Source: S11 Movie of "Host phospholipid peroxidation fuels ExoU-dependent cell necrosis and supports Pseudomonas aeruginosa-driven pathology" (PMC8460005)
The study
The authors ask how ExoU, a phospholipase toxin that Pseudomonas aeruginosa injects into host cells, affects those cells, and whether host lipid peroxidation plays a part. They use cultured cells, mice and human bronchial organoids, with or without ferrostatin-1, a lipid peroxidation inhibitor.

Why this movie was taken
It belongs to a set of six organoid movies (uninfected, exoU-expressing or exoU-deficient bacteria, each with or without ferrostatin-1). This one is exoU-deficient bacteria without ferrostatin-1. Organoids were grown from normal human lung tissue next to tumours, microinjected with bacteria (with phenol red to check the injection), re-seeded in fresh matrix and stained with propidium iodide, which enters cells whose plasma membrane is permeabilised (orange-red, over a grey transmitted-light image). Single panel, 10x objective, 37°C, one image every 15 min; the printed clock runs 0 to 690, which fits minutes. Scale bar 275 µm.

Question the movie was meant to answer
Do the shape and size of the organoid and its propidium iodide signal change over about 12 h after injection of bacteria lacking ExoU, and if so when and where?

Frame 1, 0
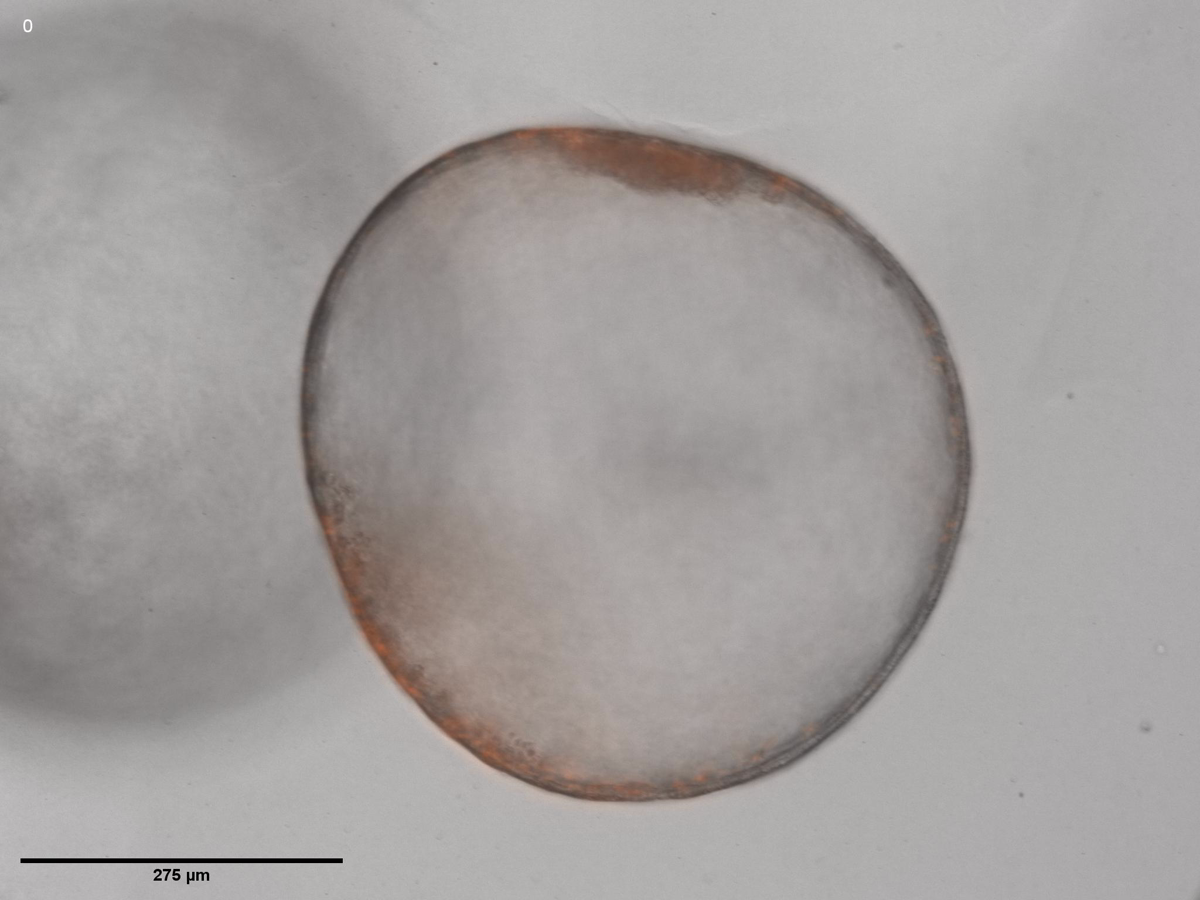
The organoid is a hollow sphere of human bronchial epithelium, about 570 µm across, whose thin cell wall encloses a fluid-filled lumen. In airway organoids grown in matrix, basal, secretory and ciliated cells typically form this wall, with apical surfaces facing inward. Tight junctions seal it, and ion and water transport into the lumen keeps it inflated. Microinjection therefore places the bacteria against the apical surface, where they would meet the epithelium in an airway. These bacteria lack ExoU, so the movie asks what infection does to the tissue without that phospholipase; their other virulence factors may still act.

At the start the barrier appears to hold, because the organoid is distended, with a smooth, continuous outline and a largely clear lumen. Some cells are already permeabilised: propidium iodide marks a thickened patch on the upper wall, a long arc of the lower-left wall and scattered spots elsewhere. The upper patch bulges into the lumen and is probably a heap of dead or shed cells, while the granular material along the lower-left arc may be similar debris. Normal turnover, damage from injection and re-seeding, or early infection could each explain this signal, and residual phenol red might darken some areas. It is the baseline against which later death must be judged.

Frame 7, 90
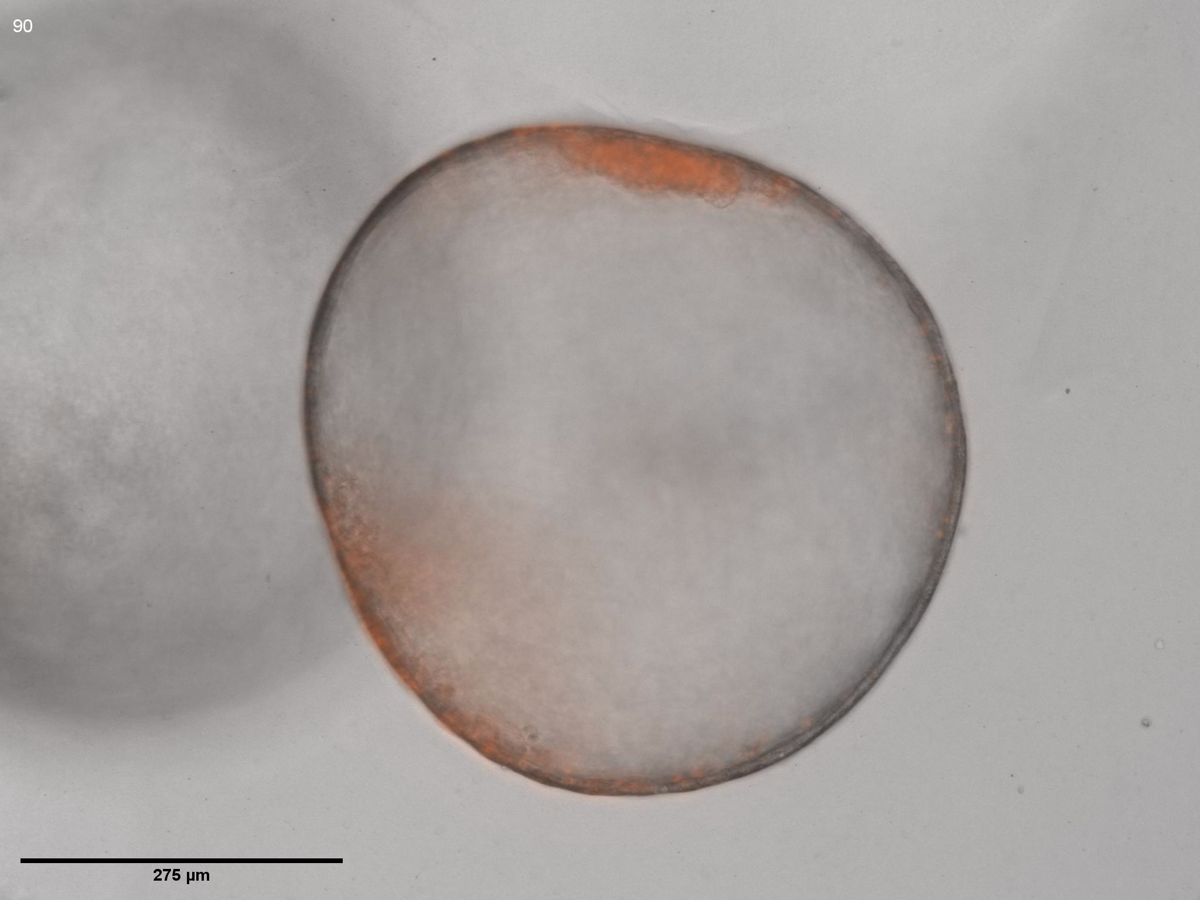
Propidium iodide builds up in the areas already marked at the start, while the epithelium elsewhere keeps excluding it. The upper heap brightens most over roughly the first 30 min, then more slowly, without spreading appreciably along the wall. The lower-left region also brightens, including a diffuse haze that probably comes from stained cells on the curved wall above or below focus. Most of the remaining wall shows only scattered spots.

Some of this rise may not be new death: the heap was already dark and thick at clock 0, so dye slowly penetrating dead cells and binding their nucleic acids would give the same early, local increase. Further permeabilisation by bacteria, perhaps through other type III effectors, could add to it. Small rounded bulges at the heap's luminal edge suggest swollen or loosening cells.

The organoid stays distended, narrowing by only about 1%, so enough living epithelium apparently remains to hold luminal fluid.

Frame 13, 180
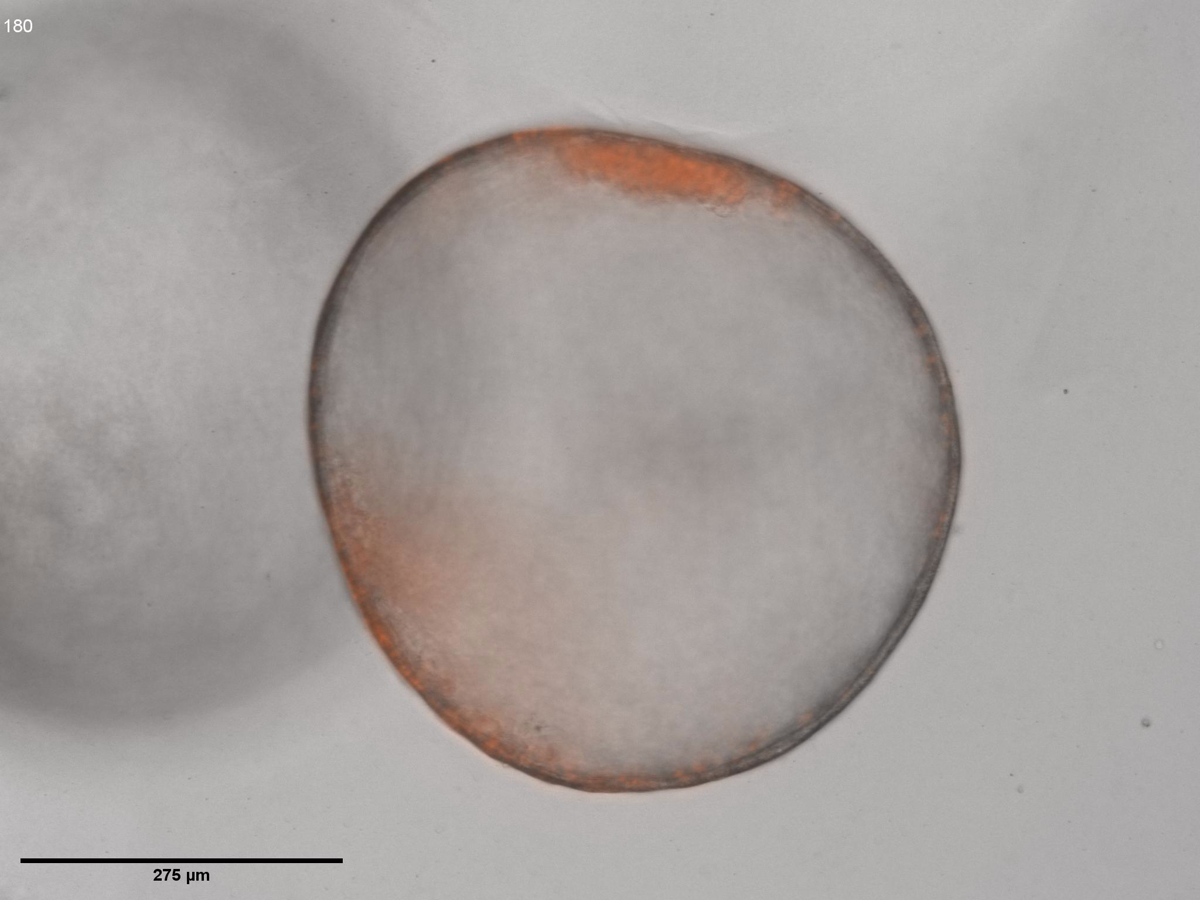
The epithelium is still confining the damage and holding most of its fluid three hours into the recording, though it is slowly deflating. Opposite walls have drawn inward together, and the organoid narrows by only about 1–2% over this interval. If it shrinks similarly in depth, that is roughly 4% of its volume. The loss is gradual, and the wall stays smooth and continuous, which argues against a rupture. Slow leakage through the permeabilised patches, weaker ion-driven fluid secretion or mild wall contraction could each explain it.

Propidium iodide has nearly levelled off in the upper heap and lower-left wall, and neither region clearly spreads. The early rise followed by a plateau favours dye filling cells that were already dead, although some continuing death cannot be excluded. The right and lower walls still carry only scattered stained spots, so most cells there keep intact membranes. Bacteria are not resolved here, so their growth or contact with the epithelium cannot be judged.

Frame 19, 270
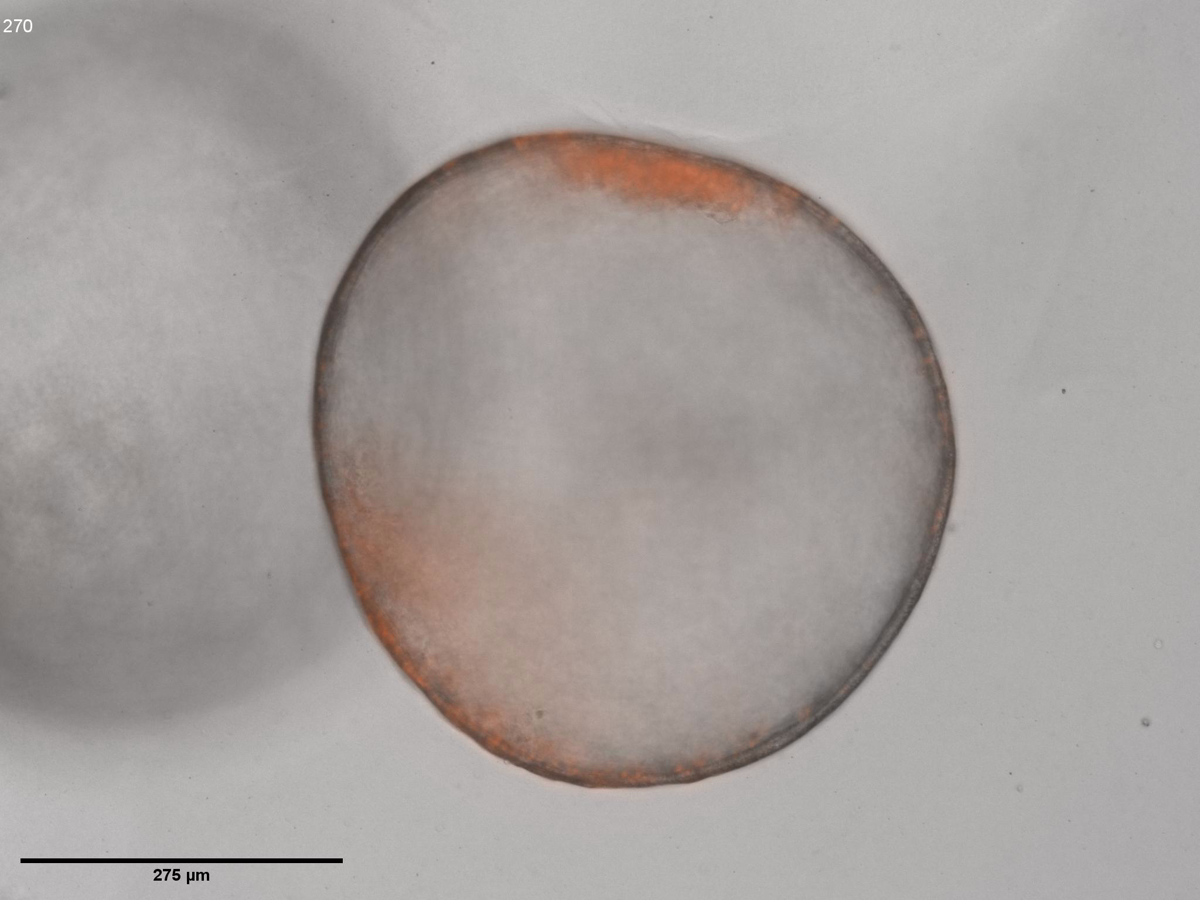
The epithelium keeps slowly losing luminal fluid without a matching wave of cell death. Width and height both shrink by another 1–1.5%, close to the earlier pace, and the wall moves inward on all sides. Such even shrinkage suggests loss of volume rather than a change of shape. If depth follows, the organoid has lost about a tenth of its volume since clock 0. It remains round and taut with no visible breach, so most of the barrier still holds.

Propidium iodide stays confined mainly to the upper heap and lower-left region, with no clear spread, and the right and lower walls keep their sparse spots. Deflation therefore continues while permeabilisation is nearly flat, so new lysis is probably not setting its pace. A steady leak through already damaged patches, or reduced fluid secretion by cells with intact membranes, fits better. The uninfected organoid filmed in the same set had lost less than 1% of its projected area by this clock time, against about 7% here, so deflation at this pace is not inevitable in these cultures. One organoid of each kind cannot show whether bacteria, injection or simple variation makes the difference.

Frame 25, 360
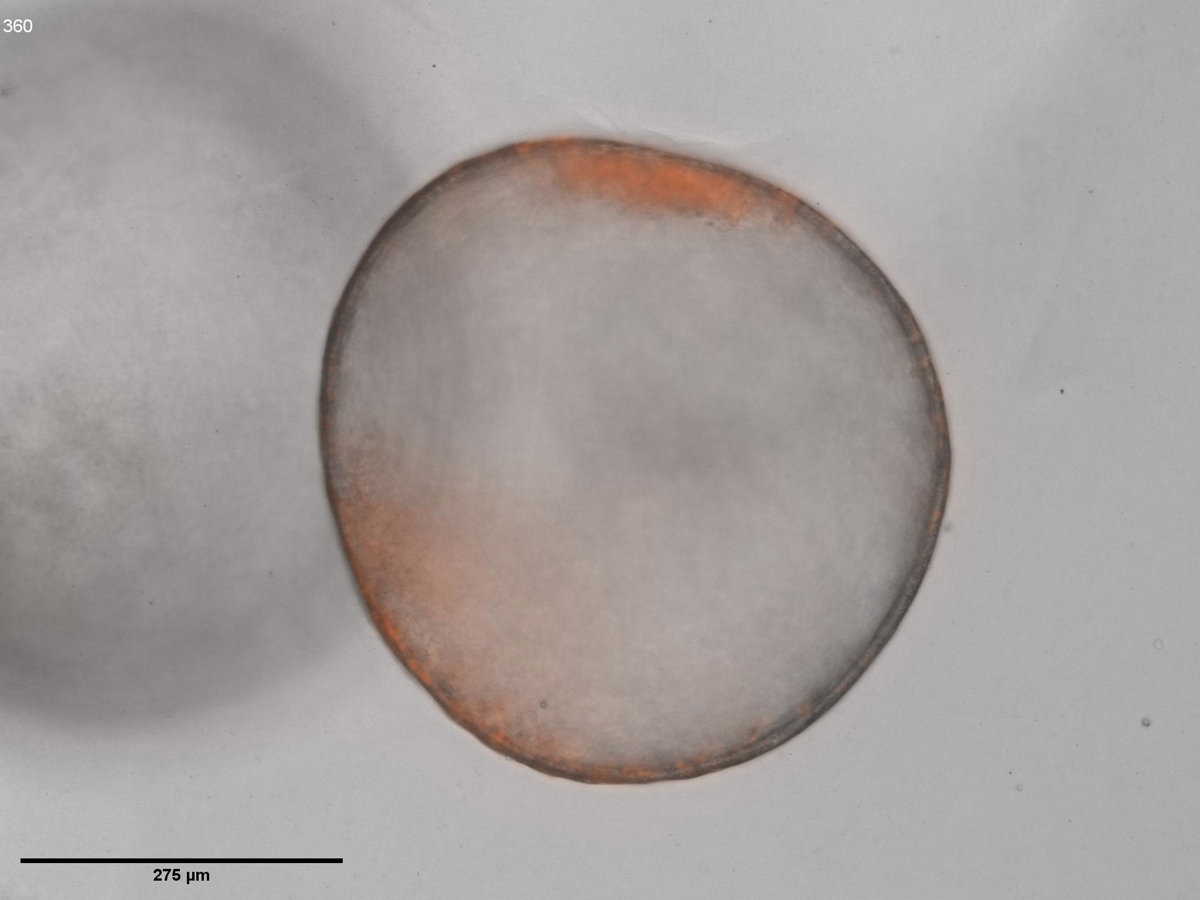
Six hours in, the epithelium is still a sealed, rounded shell that slowly deflates, and most of its cells still exclude propidium iodide. Width and height each fall by roughly another 1.5%, with no sudden step that would suggest a rupture. The organoid is now about 540 µm across, so it has lost around 15% of its starting volume if depth has followed.

The upper heap moves inward with the wall and keeps its shape and staining, so its dead cells seem to stay attached rather than dispersing into the lumen. The lower-left haze changes only slightly, and no clear new patch appears elsewhere.

Any bacteria present have therefore not caused widespread membrane permeabilisation by this point. That does not prove the unstained cells are healthy: early apoptosis or impaired ion transport would leave membranes closed to the dye. Reduced secretion or slow leakage thus remains the likeliest cause of the shrinkage.

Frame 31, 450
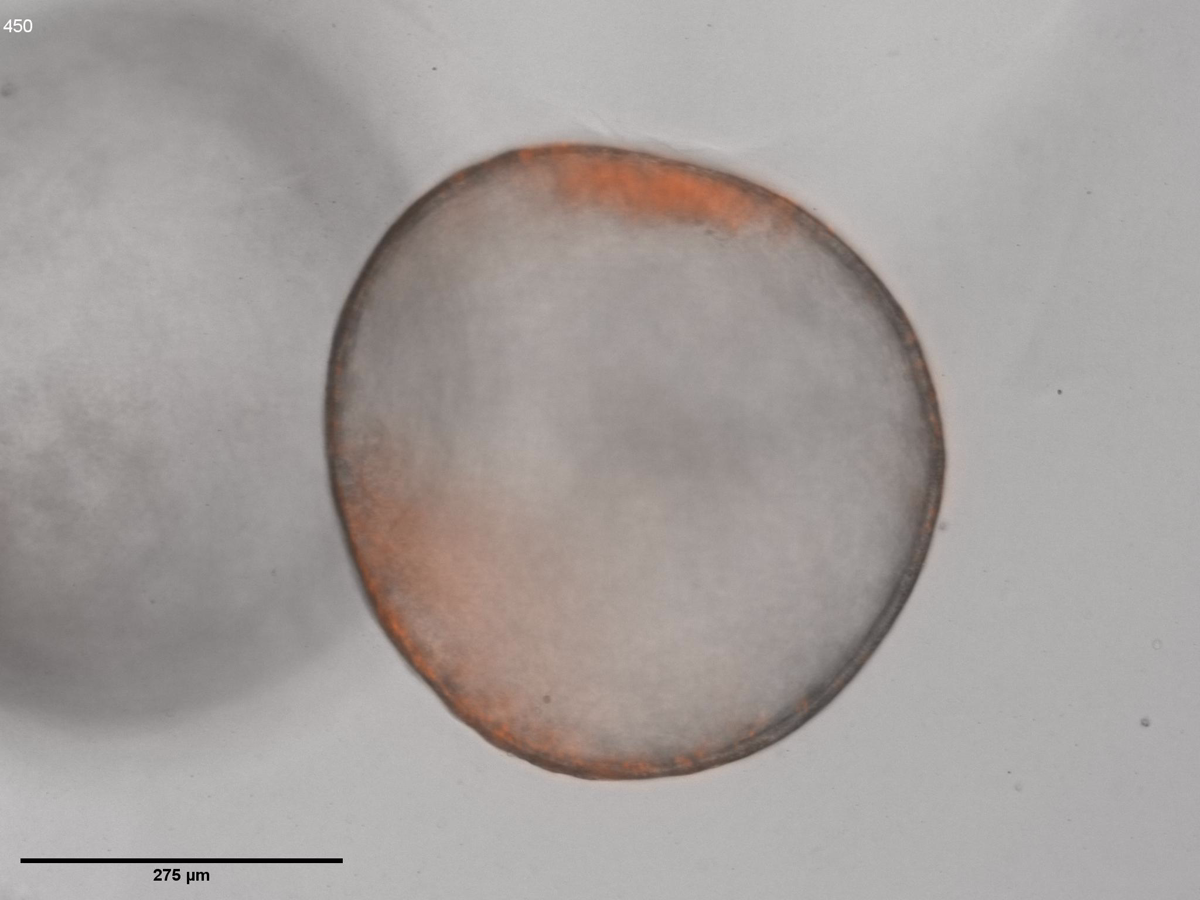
The epithelium goes on losing luminal fluid at about the same slow rate, and most of its cells still exclude propidium iodide at seven and a half hours. Both width and height fall by a further 1.5–2%, to about 530–540 by 545 µm, or roughly a fifth of the starting volume lost if depth has followed. Most of the outline stays smooth and rounded, so the wall is evidently adjusting to a smaller lumen. Its cells probably recoil, becoming slightly narrower and taller, although individual cells cannot be measured here. The lower-left stretch, where many cells are permeabilised, now shows shallow kinks instead of an even curve. Dead or weakened cells may recoil less evenly than their neighbours, but no gap opens.

The upper heap and lower-left region stain only slightly more strongly, and the right wall shows mainly its earlier scattered spots. The steady pace without new permeabilised patches continues to favour slow leakage or reduced secretion over progressive lysis. If bacteria lacking ExoU are injuring this epithelium, the injury has not yet become widespread membrane rupture.

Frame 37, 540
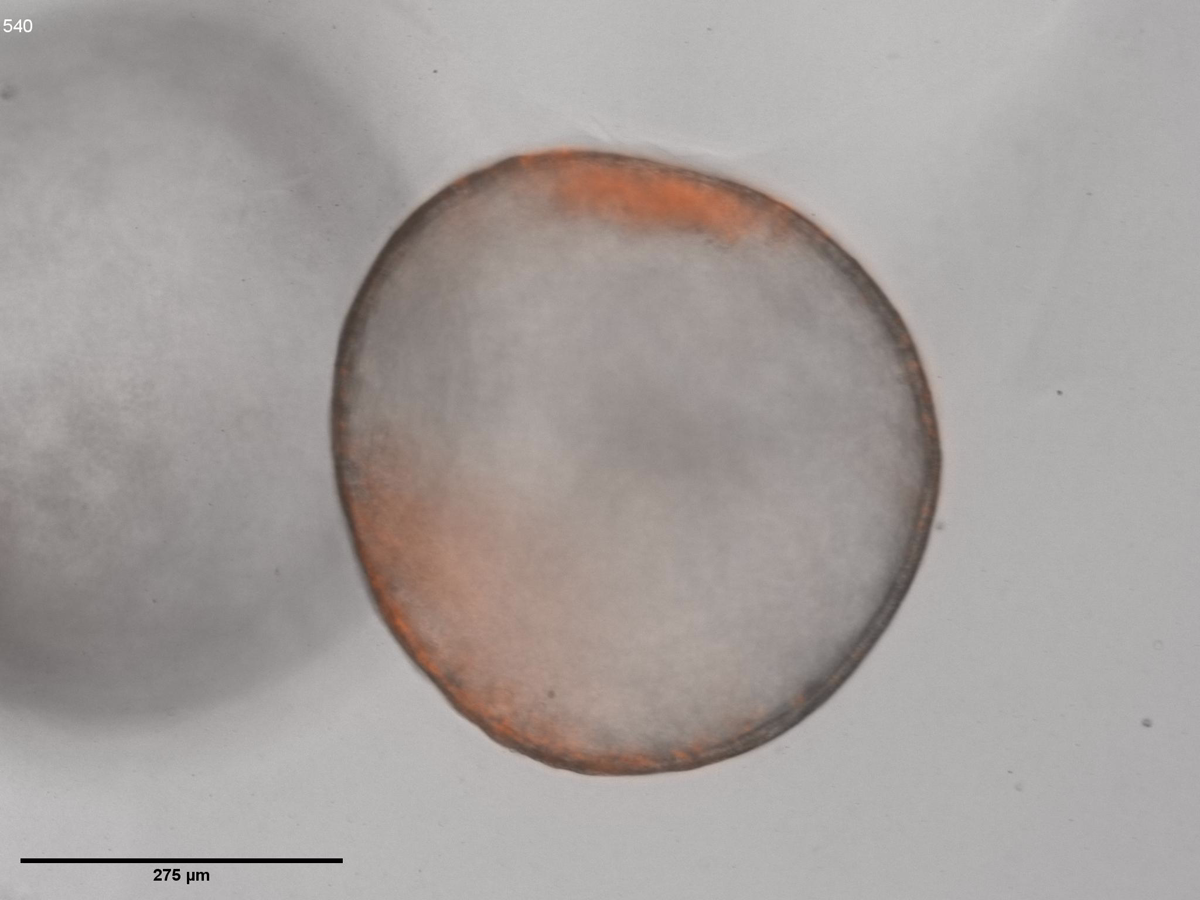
The epithelium continues its slow, even deflation at nine hours without a new wave of membrane permeabilisation. Width and height each fall by just under 2%, to roughly 520–535 µm, so nearly a quarter of the starting volume is gone if depth has followed. The wall draws in from all sides with no sudden step, which still argues against rupture. Its upper-left stretch looks slightly thicker and darker, as expected if cells recoil and grow taller around a smaller lumen, though a focus change could look similar.

The neighbouring organoid shows no comparable shrinkage, although its blurred edge limits the comparison. This weakly favours a local leak or reduced secretion over an osmotic change in the shared medium; whether that neighbour was injected is unknown.

The dead-cell heap stays attached, and propidium iodide holds its earlier distribution. Most cells therefore still have closed membranes, though their transport function may be impaired.

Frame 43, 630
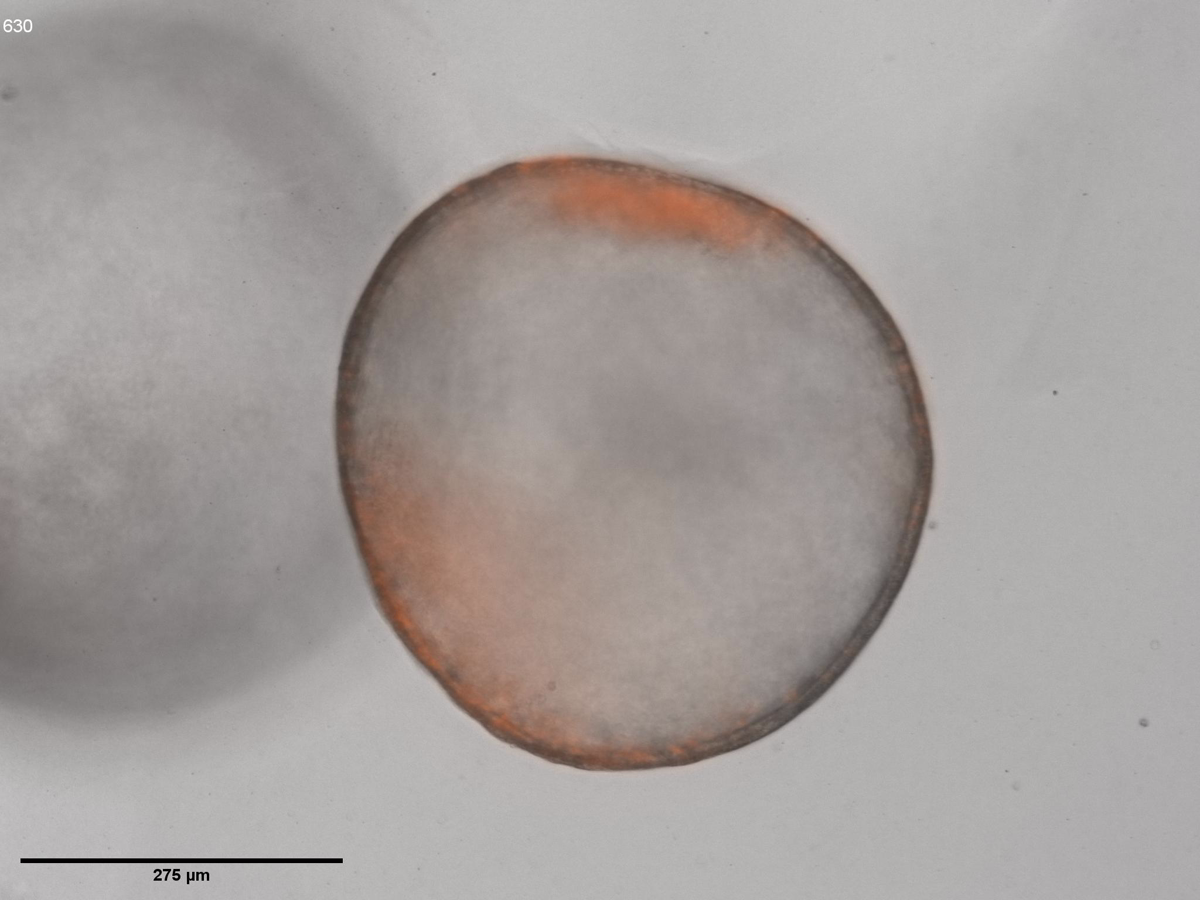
The epithelium keeps deflating slowly and evenly at ten and a half hours, still without widespread membrane permeabilisation. Width and height each fall by about 2%, to roughly 510 by 525 µm, so a little over a quarter of the starting volume is probably gone if depth has followed. The wall remains unbroken, with its shallow lower-left kinks, and the loss is gradual, so a leak or reduced secretion still fits better than rupture.

The surrounding matrix moves with the tissue: particles just outside the right wall shift inward almost as far as the wall, and more distant ones shift less. The basal surface therefore seems mechanically coupled to the gel, probably through integrin adhesions. Falling lumen pressure would let stretched epithelium and compressed matrix recoil together, although active cell contraction could pull the gel similarly.

Propidium iodide keeps its pattern but is still creeping up. The stained heap reaches slightly farther into the lumen with a softer edge, the lower-left haze is a little stronger, and the spots along the right wall have merged into a fainter, more continuous band. Tighter packing of already stained cells, slow dye binding and a small focus change could each contribute, so this is not firm evidence of new death.

